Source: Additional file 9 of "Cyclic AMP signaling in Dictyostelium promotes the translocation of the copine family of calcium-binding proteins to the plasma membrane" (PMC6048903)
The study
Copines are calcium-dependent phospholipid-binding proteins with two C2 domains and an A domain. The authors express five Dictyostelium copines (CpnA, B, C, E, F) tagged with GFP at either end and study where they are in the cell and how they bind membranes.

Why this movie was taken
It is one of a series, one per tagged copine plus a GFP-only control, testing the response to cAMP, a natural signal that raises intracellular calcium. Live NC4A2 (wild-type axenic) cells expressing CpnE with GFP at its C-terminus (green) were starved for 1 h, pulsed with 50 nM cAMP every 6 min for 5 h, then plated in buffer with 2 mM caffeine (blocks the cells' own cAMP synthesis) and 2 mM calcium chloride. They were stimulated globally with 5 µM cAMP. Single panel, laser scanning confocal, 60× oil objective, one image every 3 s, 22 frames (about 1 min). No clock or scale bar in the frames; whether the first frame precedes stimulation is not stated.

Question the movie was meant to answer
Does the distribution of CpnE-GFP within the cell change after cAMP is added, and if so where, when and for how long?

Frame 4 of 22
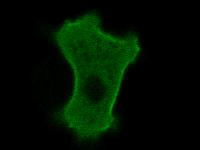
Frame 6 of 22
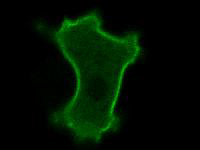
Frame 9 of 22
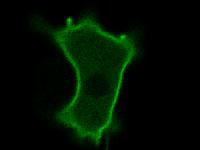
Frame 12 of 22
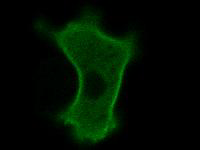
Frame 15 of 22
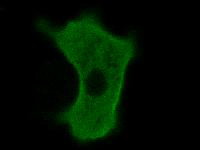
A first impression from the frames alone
CpnE-GFP makes one reversible cytosol-to-plasma-membrane cycle, loading faster than it releases. Frames: CpnE-GFP is cytosolic in frames 1-2 and the edge is barely brighter in frame 3. A clear rim stands at frame 4 and is strongest at about frames 7-9. The rim thins from about frame 11 as the cytosol refills, and is nearly gone by frame 18. Reciprocal rim and cytosol changes mean existing protein moves. Established knowledge: C2 domains can dock on acidic lipids when calcium rises. Inference: the slower release could come from slow calcium clearance, or from a second membrane interaction (such as through the A domain) that outlasts calcium. No second wave appears within the minute.

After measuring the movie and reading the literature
Calcium-binding protein visits cell edge, leaves slowly
In the two CpnE cells filmed, cAMP sends this calcium-binding protein from the cell interior to the surface membrane within about 10 to 20 seconds and it drifts back more slowly, which the source paper already reports apart from the shape of the curve.

The cause cannot be tested here: these cells carry no calcium indicator, and the set has no buffer-only copine movie and no mutant. What can be tested is the movement.

Copines are soluble proteins whose C2 domains grip acidic membrane lipids when calcium rises. In this movie one wild-type Dictyostelium cell carrying CpnE-GFP receives cAMP, and the reader saw the protein go to the membrane once and return more slowly.

The pixels agree, in 2 of 2 CpnE cells. In the main cell cytosol signal falls from 73 to 39 grey levels by frame 8 (21 s) and is back at 71-72 by frame 18, while rim/cytosol climbs from 1.14 to 2.64 and returns to 1.17. Loading takes about 11.5 s from 10% to 90%, release about 18 s. Resampling patches of the interior gives a ratio of 1.1-2.1, or 1.2-2.3 once a brightness step is removed; 14 of 19 timed patches release more slowly, so 5 do not. GFP-CpnE repeats it more sharply, about 5 s in and 25 s out, in 19 of 22 patches. GFP alone makes no rim. CpnB and CpnC make faint ones and CpnA cannot be timed. Total signal drifts, and inner and outer totals do not trade frame by frame in the main cell (r = 0.27), so strict conservation is not shown.

Calcium-driven docking is the best inference. Living CpnE cells given ionophore show a rim in calcium and none in EGTA, and CpnE binds phosphatidylserine and PI(4)P. The slow return needs no special mechanism: cAMP-evoked calcium itself peaks near 12 s and takes until about 50 s to return toward baseline. Yet CpnA leaves by about 22 s and CpnE by about 51 s after the same stimulus, so affinity or off-rate must also count. The A-domain idea is untested. EGTA-resistant pelleting is compatible with it, but the rimless EGTA cells are not encouraging.

The source paper already reports the result. Fig. 3 shows this very cell at 0, 21 and 54 s, and Fig. 4 gives CpnE on and off times and the largest magnitude of five copines. Only the continuous curve and its unequal slopes are unstated, and the published times imply them. An earlier paper saw transient CpnA visits in starved cells.

A true finding, but ordinary. A calcium indicator in the same cell would lift it, by showing whether CpnE stays after calcium has gone.

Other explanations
1. CpnE has higher calcium/lipid affinity, or saturates, so the rim persists as calcium falls. For: largest and longest response of the five. Against: nothing measured here. Can act with the main explanation; about 50% as a contributor.
2. A second, calcium-independent contact (A domain or other) holds CpnE. For: about 31-55% of CpnE pellets in EGTA, though the pellet includes nuclei, organelles and cytoskeleton. Against: no rim in live EGTA-treated CpnE cells, almost none before stimulus, 96% recovery in the main cell (80% for GFP-CpnE), and CpnF, about 88-98% EGTA-pelletable, still leaves. A domain not tested. About 12%.
3. Lipid or PI signalling sets the off-time. For: the paper links on-times to lipid choice. Not tested. About 15%.
4. Focus, spreading or scan artefact. Against: full reversal, GFP control, 2 of 2 CpnE movies, slower release survives step correction. For: total signal drifts, 5 of 19 patches disagree. Under 3% for the cycle; about 10% for the asymmetry in the main cell.
5. Response to fluid addition, not cAMP. No buffer-only copine movie; GFP alone cannot exclude it. About 5%.

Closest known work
Nearest: PMC6048903 (source, opened): same cell, same cycle, on/off times over 6-21 cells per copine. Left as new: only the curve and its unequal slopes, in 2 cells.
PMC1327671 (opened, passages): GFP-CpnA transiently on plasma membrane and vacuoles, 1-10 s, sometimes repeated, in a few starved cells, put down to calcium spikes. Differs: CpnA, spontaneous, global cAMP had no effect there.
PMC13696953 (opened, passages): cAMP calcium transient by GCaMP3, peak about 12 s, toward baseline within 50 s, needs IplA. Same fast-up slow-down shape; no copine.
PMC11012017 (opened, passages): larger calcium responses start and peak earlier. No copine.
PMC4874034 (not opened; abstract opening only): Copine-6 recruited to spine membranes by calcium transients in neurons.
PMC10968396 (not opened; abstract opening only): copine review.

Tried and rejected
- Saturation, repeated frames, large bleaching: rejected for the main movie.
- Focus as sole cause: rejected for the cycle by full return and the second CpnE movie; slower release survives removal of the frame 12-13 step. Still limits exact times.
- Spatially ordered loading or release: sector map patchy where protrusions leave focus; no reliable wave.
- Asymmetry in CpnA, B, C: rims too weak (B, C); CpnA-GFP has some saturated pixels early and dim, noisy late frames.
- Tag position changes loading speed (11.5 s against 5 s): one cell each; authors report no apparent effect of tag end.
- Strict conservation of inner and outer signal: came out against, r = 0.27 in the main movie; GFP-CpnE r = -0.35.

